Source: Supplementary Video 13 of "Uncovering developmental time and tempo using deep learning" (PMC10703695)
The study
The authors train a neural network (Twin Network) on images of normally developing embryos. It scores how alike two embryo images are (cosine similarity), and they test its use for staging embryos and comparing development under different conditions.

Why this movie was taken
It is one of a series comparing untreated zebrafish embryos with embryos in which one signalling pathway was altered; here Wnt signalling was inhibited with a small molecule (not named in the text). Left: plot of mean cosine similarity (yellow line; pale envelope, s.d.) against time in minutes; the whole curve is drawn from the start, and a moving red dashed line marks the current timepoint. Middle: one representative untreated reference embryo (group n = 44). Right: one –Wnt embryo (n = 18). Images are greyscale; no fluorescent marker is described. Both embryos are shown from 2.0 to 26.0 h postfertilization, acquired every 2 min; 0 min on the plot should be 2.0 h. Orientation may differ between embryos. Scale bars 500 µm.

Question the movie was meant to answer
Does the Wnt-inhibited embryo look different from the untreated one over this period, and if so, when and in what way?

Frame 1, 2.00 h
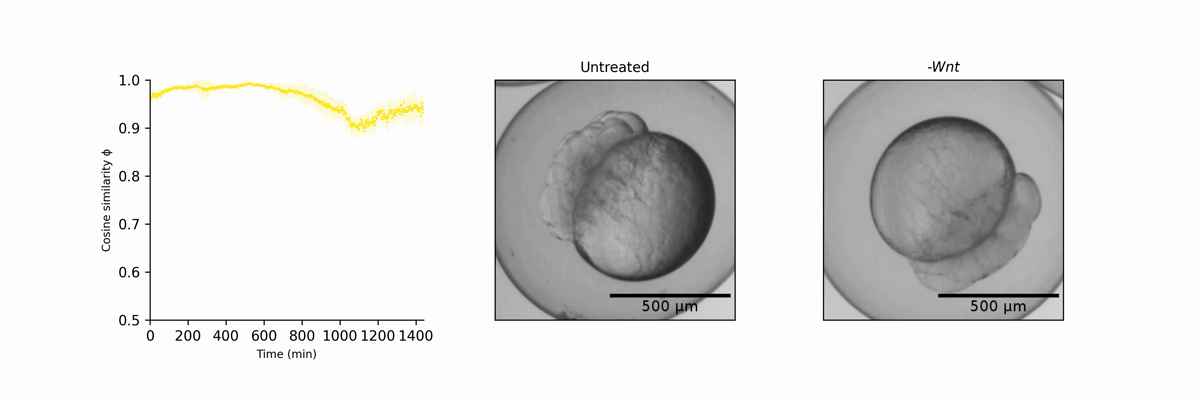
Each zebrafish embryo is a cap of dividing blastomeres sitting on one large yolk cell, inside a transparent chorion. Maternal mRNAs and proteins drive these early cleavages, which are fast, nearly synchronous and involve almost no growth, so each round splits the same cytoplasm into smaller cells. In the untreated embryo the cap is still a mound of large, rounded blastomeres bulging from the animal side of the yolk, which fits cleavage stage at about 2 h. The –Wnt embryo has the same basic layout, but its cell boundaries are harder to see, with one large bulge at the cap's edge; viewing angle or a small difference in cleavage timing could explain this.

From other work, maternal Wnt/β-catenin signalling helps set up the dorsal organizer around the midblastula transition. Later Wnts pattern ventrolateral and posterior tissue and sustain the tailbud, while non-canonical Wnts guide convergent extension. The experiment asks which of these steps visibly fail, but the unnamed inhibitor leaves its target branch and onset of action open. Similarity starts near 0.97, so the groups begin much alike. The pre-drawn curve falls to about 0.90 near 1,100 min (roughly 20 h), suggesting that any effect on form emerges mainly after gastrulation.

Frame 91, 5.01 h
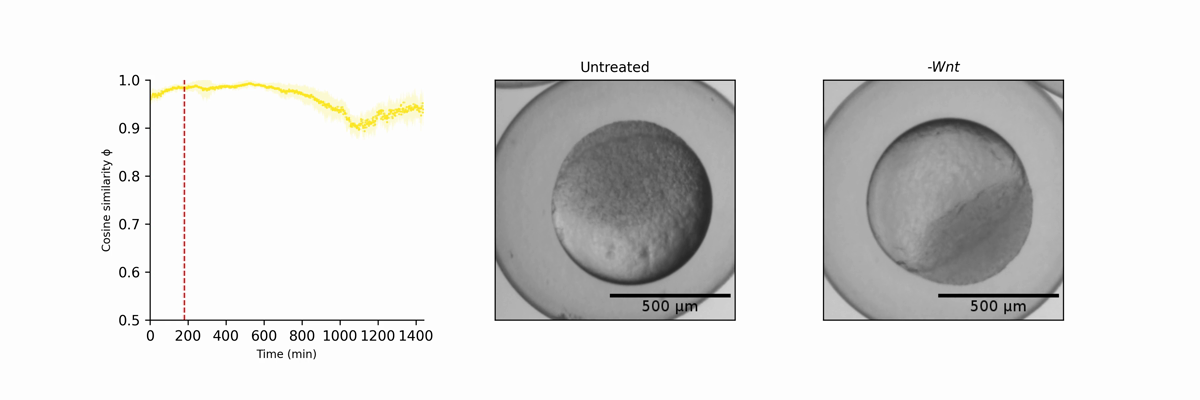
Both embryos pass from cleavage into blastula and start epiboly, with no clear sign that Wnt inhibition stalls either process. Division without growth cuts the blastomeres from distinct lobes at 2.5 h to a fine grain by about 3.5 h. The –Wnt blastomeres are plainly lobed at 2.5 h, so their faint outlines at 2 h were not a lasting difference. From about 4 h the tall cap flattens, the constriction at its base disappears, and by 5 h cap and yolk form nearly one sphere as the blastoderm spreads vegetally.

From other work, cycles lengthen and zygotic transcription rises near 3 h. Deep cells then intercalate radially, thinning the blastoderm while the yolk domes upward and the yolk syncytial layer helps pull the margin. The untreated cap looks more extensive, probably because that embryo has rolled its animal side toward us. Similarity is about 0.98. Altered dorsal specification could still be hidden here, as the organizer normally becomes visible as the shield only near 6 h.

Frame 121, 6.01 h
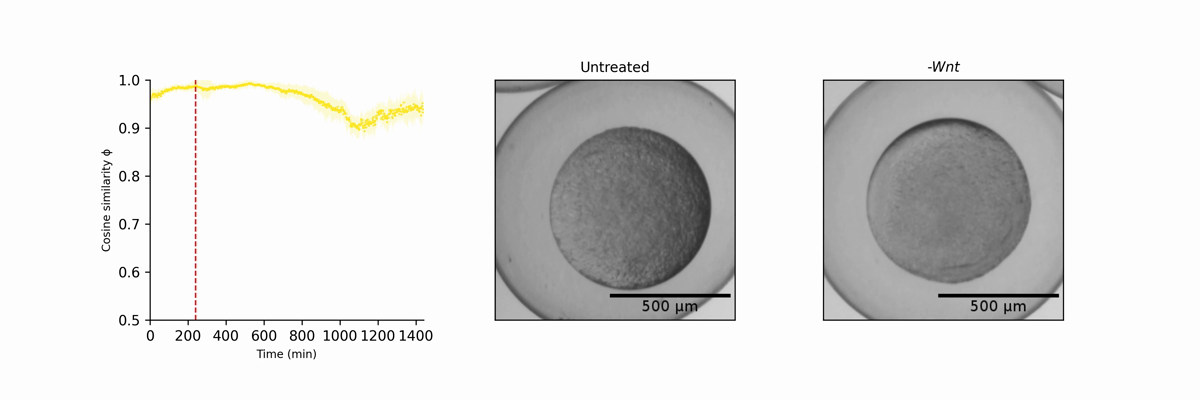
Epiboly reaches its early gastrula phase in both embryos, but each also rolls its animal side into view, so the full cell cover at 6 h does not mean the yolk is enclosed. In the untreated embryo, small marks on the yolk slide toward the edge between 5 and 5.5 h and then vanish, as rotation would cause. The –Wnt blastoderm border likewise sweeps across the face within the hour, faster than spreading alone is likely to explain. Deep cells are probably still intercalating while the yolk syncytial layer helps draw the margin vegetally.

In other zebrafish work, the margin pauses near 50% epiboly while mesendoderm internalizes, thickening into a germ ring and then the dorsal shield. The faint arc near the –Wnt rim is not good evidence of this: it can be followed back to the boundary between cap and yolk at 5 h, which slides outward as the embryo rolls. Neither embryo shows a clear shield, and with the margins turned to the edge this says nothing about organizer loss. The finer –Wnt texture may be focus. Similarity stays near 0.98 to 0.99, so no Wnt-dependent delay is evident.

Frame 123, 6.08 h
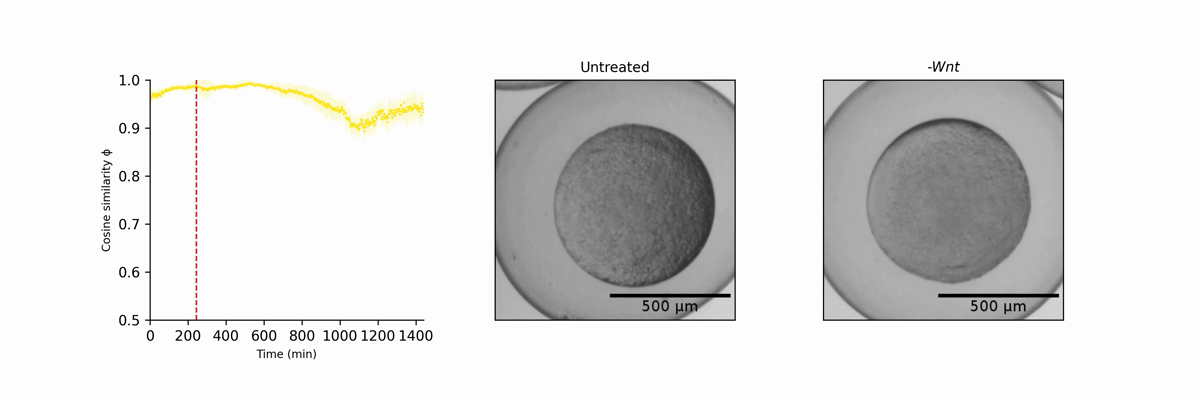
Neither embryo visibly changes its stage in these four minutes; both remain covered on the visible side by a fine-grained sheet of blastoderm cells, with similarity still near 0.98. The untreated embryo shifts by about 20 µm, but its chorion and the neighbouring chorion shift with it, so this is movement of the field rather than cell migration or rolling within the chorion. Its cell texture also changes slightly, which may reflect small rearrangements of deep cells or focus.

The lack of change fits the tempo of gastrulation. In other zebrafish work, the margin advances only about 1 µm per minute at this stage, so four minutes of epiboly would move it by roughly one pixel, and here the margin lies out of view. Mesendoderm is probably internalizing at that hidden margin in both embryos, so this interval cannot show whether Wnt inhibition has altered the organizer or early convergence.

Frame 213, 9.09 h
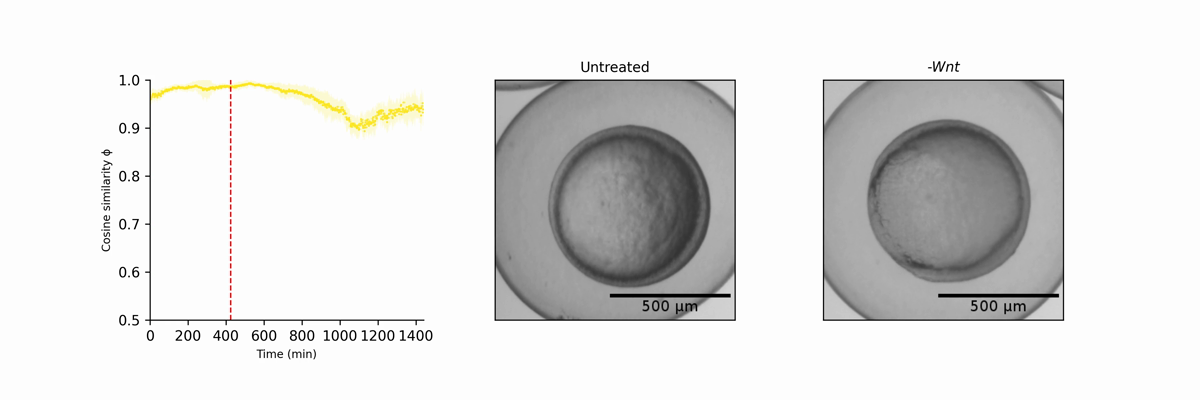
Mesendoderm internalizes in both embryos and forms a germ ring. By 6.58 h each blastoderm, seen roughly from the animal side, has a distinct ring inside its outline, and by 7.08 h the ring is thicker. The –Wnt ring appears first as an arc on one side just after 6 h and then closes, whereas the untreated ring comes up around most of the rim by about 6.4 h. The untreated ring is widest on one side, with a small inward point that could be the shield. The –Wnt ring is also uneven, so organizer loss is not evident, although neither view settles dorsal identity.

From 7.5 h the rings give way to a rim of tissue around a clearer yolk. Epiboly is probably carrying the margin past the equator while the overlying cells thin and spread. The untreated rim is nearly complete by 9.09 h, after its coarse-grained sector disappears; the –Wnt embryo still has a similar sector. This could be a slight lag or altered convergence, but tilt is as likely, and group similarity stays near 0.98 to 0.99.

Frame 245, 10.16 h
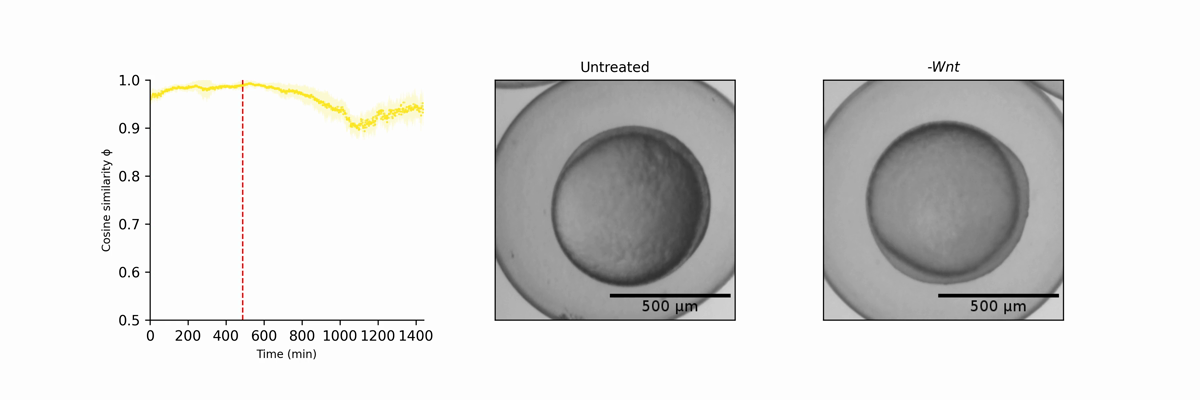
Both embryos probably complete epiboly and begin to concentrate tissue along a body axis. The untreated rim, nearly even at 9.09 h, thins steadily on one side while staying thicker across much of the opposite arc. The –Wnt embryo loses its coarse-grained sector by 9.45 h, leaving a nearly continuous rim that also becomes uneven by about 10 h. This weakens the case for a lasting epiboly delay: any lag in this individual is short, and yolk plug closure is not directly visible in either.

In other zebrafish work, convergence and extension pile cells dorsally and thin the ventral side as the tailbud forms near 10 h. That could produce these uneven rims, although rolling could bring thicker tissue into profile. The –Wnt embryo can still redistribute tissue, so gross convergence is not evidently lost, but axis length and head–tail identity cannot be judged yet. Group similarity, about 0.99 and near its peak, agrees that any Wnt effect on form is still small.

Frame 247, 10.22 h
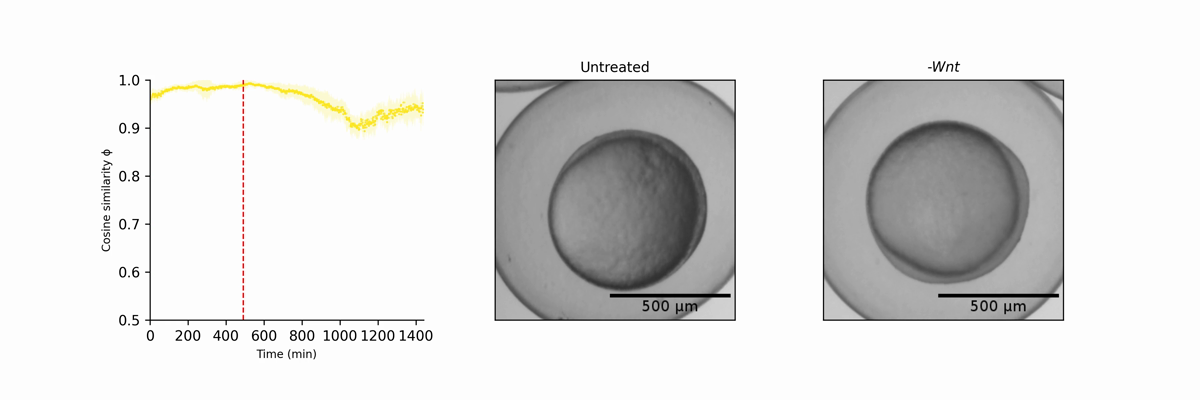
Neither embryo visibly advances in these four minutes. Both keep an uneven rim of tissue around the yolk, which fits the end of gastrulation near bud stage, and group similarity stays at about 0.99. The untreated embryo moves by roughly 20 µm, but its chorion, the specks around it and the neighbouring chorion move with it, so this is another shift of the field. The thick arc of its rim keeps its place and width, so the embryo has not rolled appreciably, and its slightly altered surface texture may be focus or small cell rearrangements.

In other zebrafish work, converging cells move at roughly a micrometre per minute, so cells probably still gathering toward the dorsal axis would shift by only about a pixel here. The stable rims therefore neither support nor rule out slower convergence under Wnt inhibition. A clearer test will be whether each embryo forms a recognisable head and tailbud.

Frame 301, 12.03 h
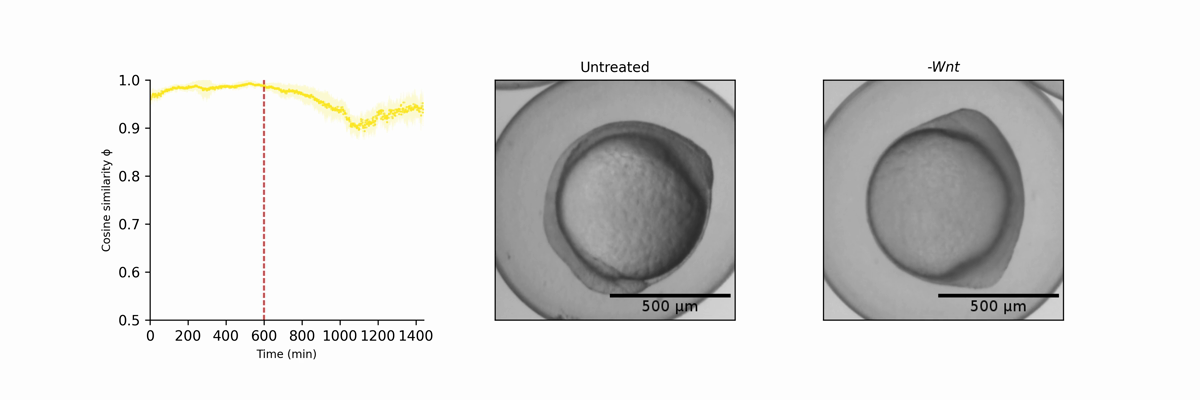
Both embryos now form a recognisable body axis along one side of the yolk, with a thickening at each end, so Wnt inhibition has not abolished axis formation. The untreated bulge appears by 10.52 h, and a band of tissue spreads along the formerly bare side by 10.82 h. Such a rapid change probably includes rolling into profile, so that side was not reliably ventral, as I implied earlier. Its lower end then advances more slowly around the yolk. The –Wnt ends swell mainly after 11 h, with thinner tissue between them.

These ends are probably the head and tailbud, but I cannot assign them securely, nor resolve somites. In other zebrafish work, convergence and extension lengthen the axis while neural tissue thickens and tailbud progenitors supply posterior tissue. The –Wnt axis appears to span less of the yolk, which could mean reduced extension or posterior growth, a delay, or an oblique view. Group similarity has only just begun to fall from about 0.99, so any divergence remains slight.

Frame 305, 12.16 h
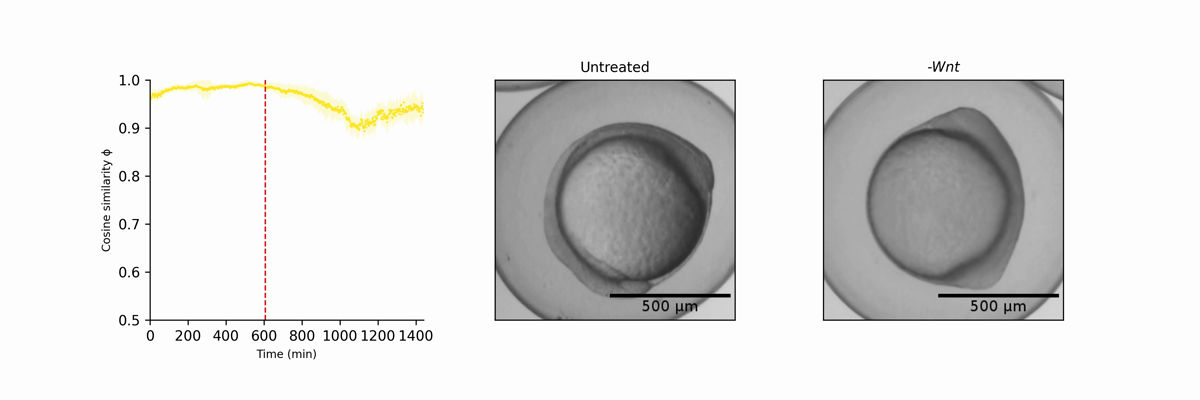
Neither embryo visibly advances in these eight minutes. Each keeps the same body axis curved around the yolk, with a swelling at both ends, and group similarity stays just below 0.99. The untreated embryo moves by roughly 30 µm and then moves back, but its chorion moves with it, so this is another shift of the field rather than twitching or axis growth. Its end swellings keep their shape and their places on the yolk, as do those of the –Wnt embryo.

The stillness fits the tempo of early segmentation. In other zebrafish work, a somite pair forms about every 30 minutes near 28.5 °C, so even an untreated embryo would complete less than one. Tailbud progenitors and converging cells are probably still adding to and lengthening both axes, but too slowly to show here. The apparently shorter –Wnt axis persists, but eight minutes cannot separate slower extension from delay or viewing angle.

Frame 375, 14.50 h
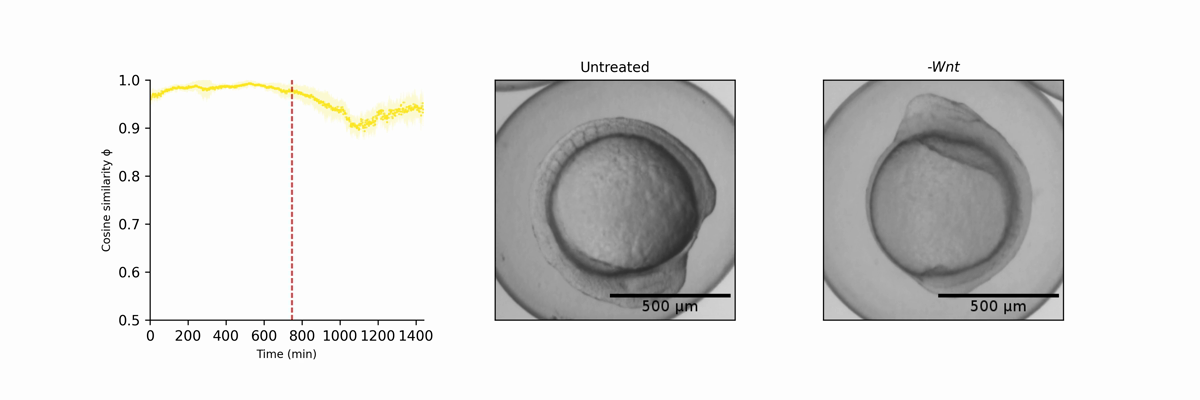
The untreated embryo is now visibly segmenting its trunk. Block-like somites can be made out by 12.93 h, and more boundaries sharpen along the axis by 14.5 h. Their position lets me assign the ends: the end below the yolk, where a rounded outline that is probably the eye primordium emerges, is the head, and the bulge at the side is the tailbud. The bulge stands out more from the yolk, probably as progenitors keep supplying posterior tissue. Some boundaries may simply be coming into focus.

The –Wnt embryo instead enlarges its upper end into a tall, clearer mass, probably the head, while the opposite end flattens and thins. Its axis still spans much less of the yolk, and I see no clear somites. In other zebrafish work, Wnt loss expands anterior neural tissue and depletes tailbud progenitors, which would fit, although rolling or a dorsal tilt could also contribute. Group similarity slips to about 0.975, so the divergence is real but still modest.

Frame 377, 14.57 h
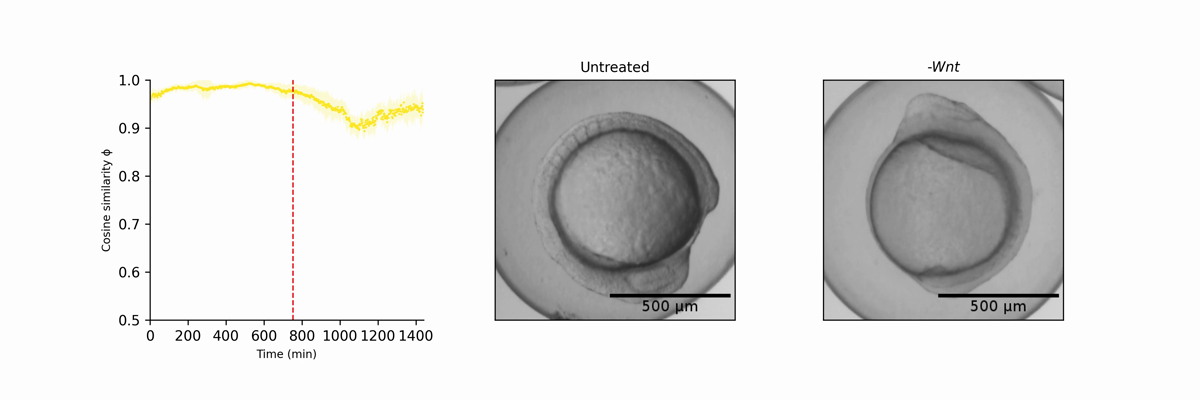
Neither embryo visibly advances in these four minutes. The untreated embryo moves by roughly 20 µm, but its chorion and the specks around it move with it, so this is another shift of the field. It keeps the same row of somites, and the rounded eye primordium shows better mainly because the head has moved clear of the scale bar, which strengthens the head assignment.

The smoother tissue between the visible somites and the tailbud is probably still largely unsegmented presomitic mesoderm. In other zebrafish work, Wnt from the tailbud helps keep this tissue immature until the segmentation clock, with a period of about 30 minutes, sets the next boundary, so no new somite is expected here.

The –Wnt embryo keeps its tall, presumed head mass and thin opposite end, with no clear somites. That holds between frames, but a brief stable view cannot separate posterior loss from tilt. Group similarity stays near 0.975.

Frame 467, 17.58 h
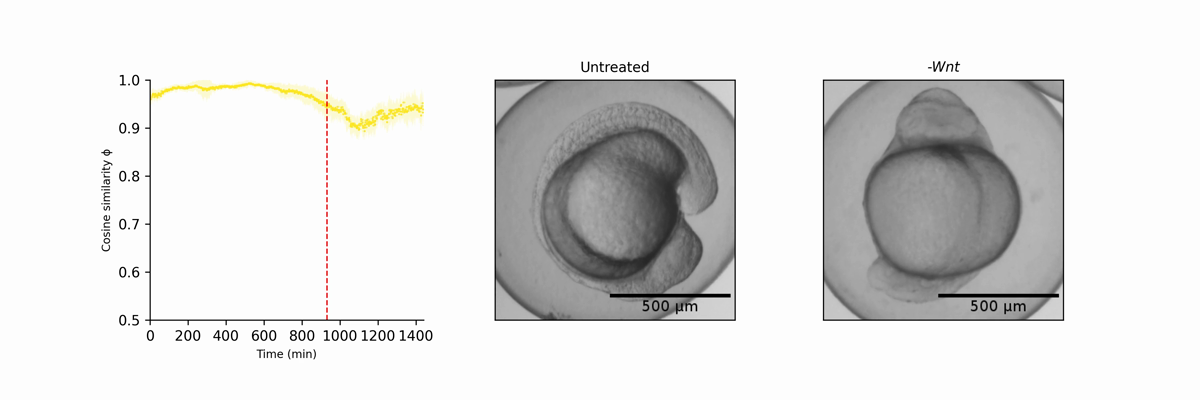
The untreated embryo begins tail outgrowth. Its tailbud starts to overhang the yolk by about 15 h, is clearly undercut by 16 h, and by 17.58 h forms a blunt tail curving away from an indented yolk. Somite texture reaches closer to it, and the head projects more. In other zebrafish work, Wnt helps maintain the tailbud progenitors behind this growth while the segmentation clock adds somites. A slight roll probably exaggerates the change in yolk shape.

The –Wnt embryo mainly turns. Its axis leaves the profile after about 16 h, while a dark crease appears across the yolk, probably where the axis presses on it. The presumed head narrows into a symmetrical dome, and the opposite end protrudes as a rounded lobe by 17 h. That weakens my earlier suggestion of posterior thinning, which was partly viewing angle. The lobe, probably the tailbud, begins to overhang the yolk at about 17 h and projects about 45 µm beyond its notch by 17.58 h, so outgrowth seems to start some two hours late. The preceding turn may have hidden an earlier start. No clear somites appear. Group similarity falls to about 0.95, although orientation may contribute.

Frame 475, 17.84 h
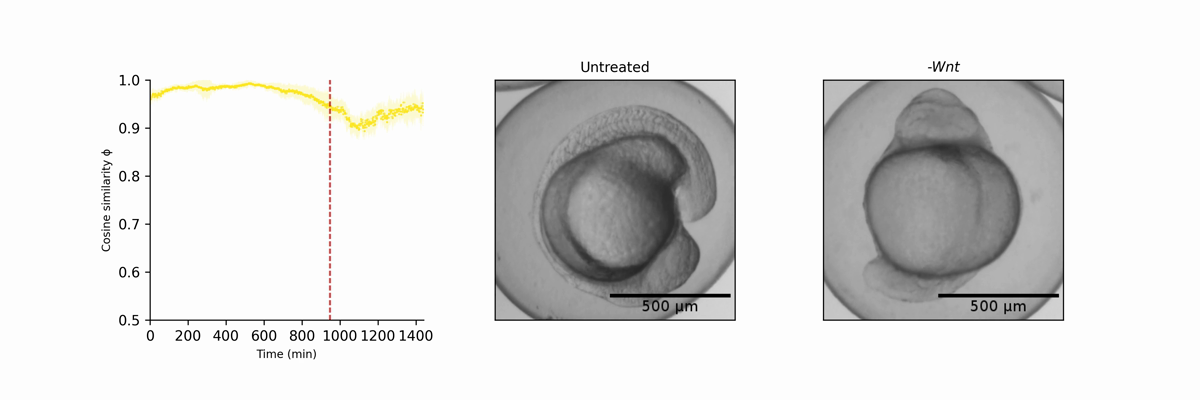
The untreated embryo keeps freeing its tail from the yolk, but 16 minutes adds little. After allowing for another shift of the field that carries the chorion too, its blunt tail tip reaches roughly 10 to 15 µm closer to the head, and the cleft beside the yolk opens slightly. Progenitor supply and elongation of posterior tissue probably drive this, although slight uncurling or roll could add to it. The yolk beneath the tail looks a little more like a separate lobe, perhaps the start of the yolk extension. At about 30 minutes per somite, less than one new pair is expected, and I cannot identify one.

The –Wnt embryo keeps its domed presumed head and extends its tail lobe, which now overhangs the yolk by about 75 µm, against 45 µm at the start of the interval. Some of that may be a small roll, as the yolk crease fades at the same time, but the lobe is becoming a short, undercut tailbud. Similarity slips to about 0.94, consistent with a growing group difference, though this interval alone cannot separate reduced tail growth from delay.

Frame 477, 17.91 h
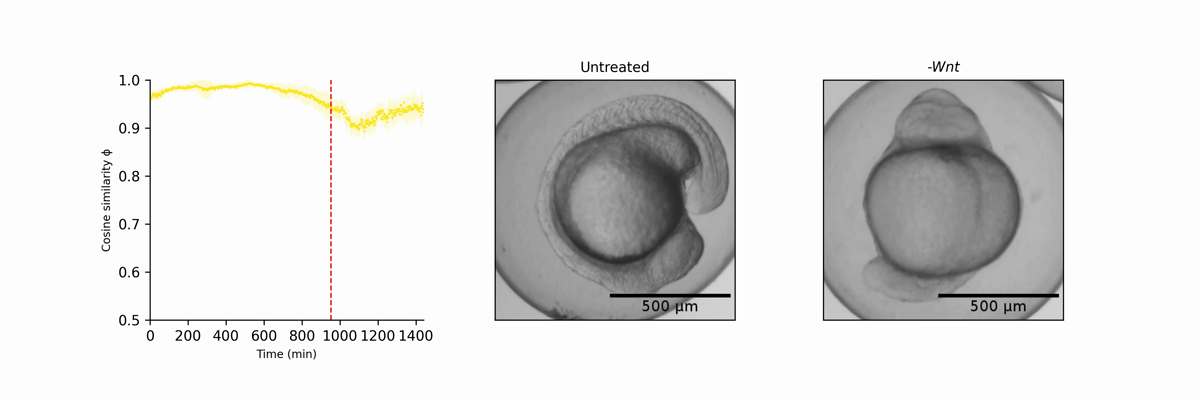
The untreated embryo abruptly changes posture within the chorion rather than growing. After subtracting a field shift of roughly 40 µm, seen in the chorion and its specks, the head barely moves, but the outer bend of the tail lies about 35 to 40 µm farther from the yolk. The trunk and hindbrain form a wider band along the opposite side, and the overlapping yolk contours narrow. The embryo has probably rolled toward a truer side view. The change occurs within four minutes and then persists, much too fast for posterior growth or new somites.

In other zebrafish work, spontaneous coiling begins near 17 h, as spinal motor circuits start to drive trunk muscle. One coil could have turned this embryo, but two-minute sampling would miss the contraction, and a passive roll remains possible. The yolk's posterior lobe survives the turn, supporting an early yolk extension.

The –Wnt embryo stays still, which says little about its motor system. Similarity holds near 0.94.

